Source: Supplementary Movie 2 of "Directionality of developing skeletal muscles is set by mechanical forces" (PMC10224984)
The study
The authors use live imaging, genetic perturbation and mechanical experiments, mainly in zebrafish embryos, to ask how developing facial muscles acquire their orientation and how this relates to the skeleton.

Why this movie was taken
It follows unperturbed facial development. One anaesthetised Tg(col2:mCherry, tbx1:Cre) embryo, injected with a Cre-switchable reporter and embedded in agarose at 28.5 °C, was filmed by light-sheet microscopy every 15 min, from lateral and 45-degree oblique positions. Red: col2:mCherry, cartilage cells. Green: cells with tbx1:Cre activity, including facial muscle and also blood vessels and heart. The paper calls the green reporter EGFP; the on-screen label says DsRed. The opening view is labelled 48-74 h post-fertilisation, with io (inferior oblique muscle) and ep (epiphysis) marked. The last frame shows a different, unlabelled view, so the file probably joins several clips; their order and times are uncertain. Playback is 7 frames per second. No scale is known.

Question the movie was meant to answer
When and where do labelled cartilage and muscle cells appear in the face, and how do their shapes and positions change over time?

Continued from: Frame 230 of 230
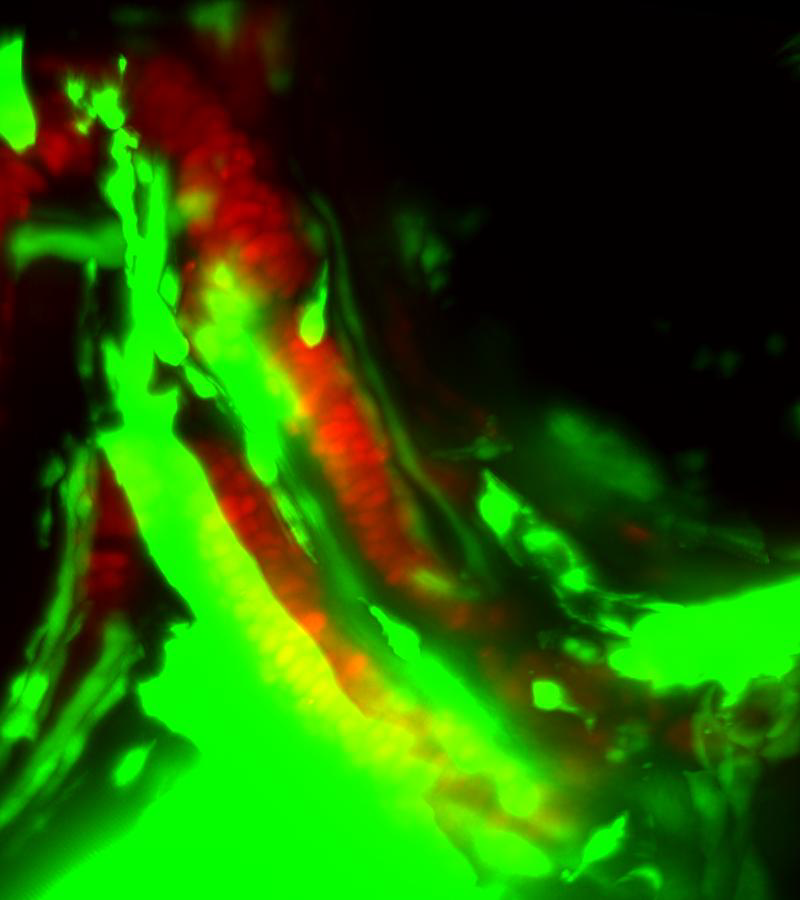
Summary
Facial muscle and skeleton mature together: chondrocytes switch on col2, flatten and stack into rods, while tbx1-lineage muscle cells elongate and align beside them. The file joins three clips (frames 1–84, 85–157, 158–230), each starting at 48 h after a brief held image. Their labels run to 74, 70 and 70 h, which would need about 20 min per frame; the stated 15 min would give only about 19, 16 and 16 h.

In the first clip, the inferior oblique changes from a short fan into a cable about three times as long, as the ethmoid plate extends beside it; late on, both slow. In the second, imp cells emerge from a faint group, align by about frame 120, lengthen by roughly another quarter by about frame 150, then nearly hold. In the third, the adductor mandibulae already has an axis before strong cartilage signal. From frames 180 to 230 it lengthens by roughly 45% and turns about 35 degrees as the jaw advances. Head straightening probably contributes, and no mechanical cause is tested.

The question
The movie answers this partly. It shows clearly where labelled tissues appear and how they change. Skull-base col2 signal precedes jaw signal (frames 1, 85). Meckel's and the palatoquadrate begin as rounded cells (106, 173) and later stack (120–142, 195–230). The inferior oblique and adductor have elongated strands before nearby resolvable chondrocytes (1, 158), whereas the imp becomes ordered alongside cartilage (106–120). This order agrees with published myosin onset, about 53 h for the adductor and 62 h for the imp (PMC2270811). Muscles then narrow, lengthen or turn differently (30–84, 120–151, 180–230).

Exact onset times remain unclear: reporter and exposure affect detection, labelling is mosaic, and clip timing is uncertain. One embryo with changing head pose cannot show whether cartilage growth orients muscle.

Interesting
1. A tbx1-lineage cell stays at the Meckel's–palatoquadrate gap in two views (142, 230), possibly the same cell. In the third clip a process linking it to a presumed vessel beads, parts from the cell first and is then lost (173–192). It could be a joint-associated, vascular or resident immune cell. Its persistence is fairly certain, its identity unknown. Joint, endothelial and macrophage reporters would identify it, and ablation would test its role.

2. Muscle lengthening roughly tracks the neighbouring cartilage. While the plate's front advances nearly twice as far as its rods, the inferior oblique's nasal tip nearly keeps up with it (66–76). The imp gains about as much as the span from Meckel's tip to the joint (120–151), and the adductor lengthens as the jaw carries its front end away (180–230). I am fairly sure of the match, less so of the cause. Three-dimensional tracking of attachments, with laser cuts or blocked cartilage growth, would test it.

3. Presumed vessels beside the jaw form, branch, thin and break (107–112, 180, 195–230), perhaps being pruned as cartilage and muscle expand. I am only moderately sure, since some strands proved likely muscle and depth could mimic breaks. Imaging an endothelial reporter with blood flow, then stopping flow, would test this.

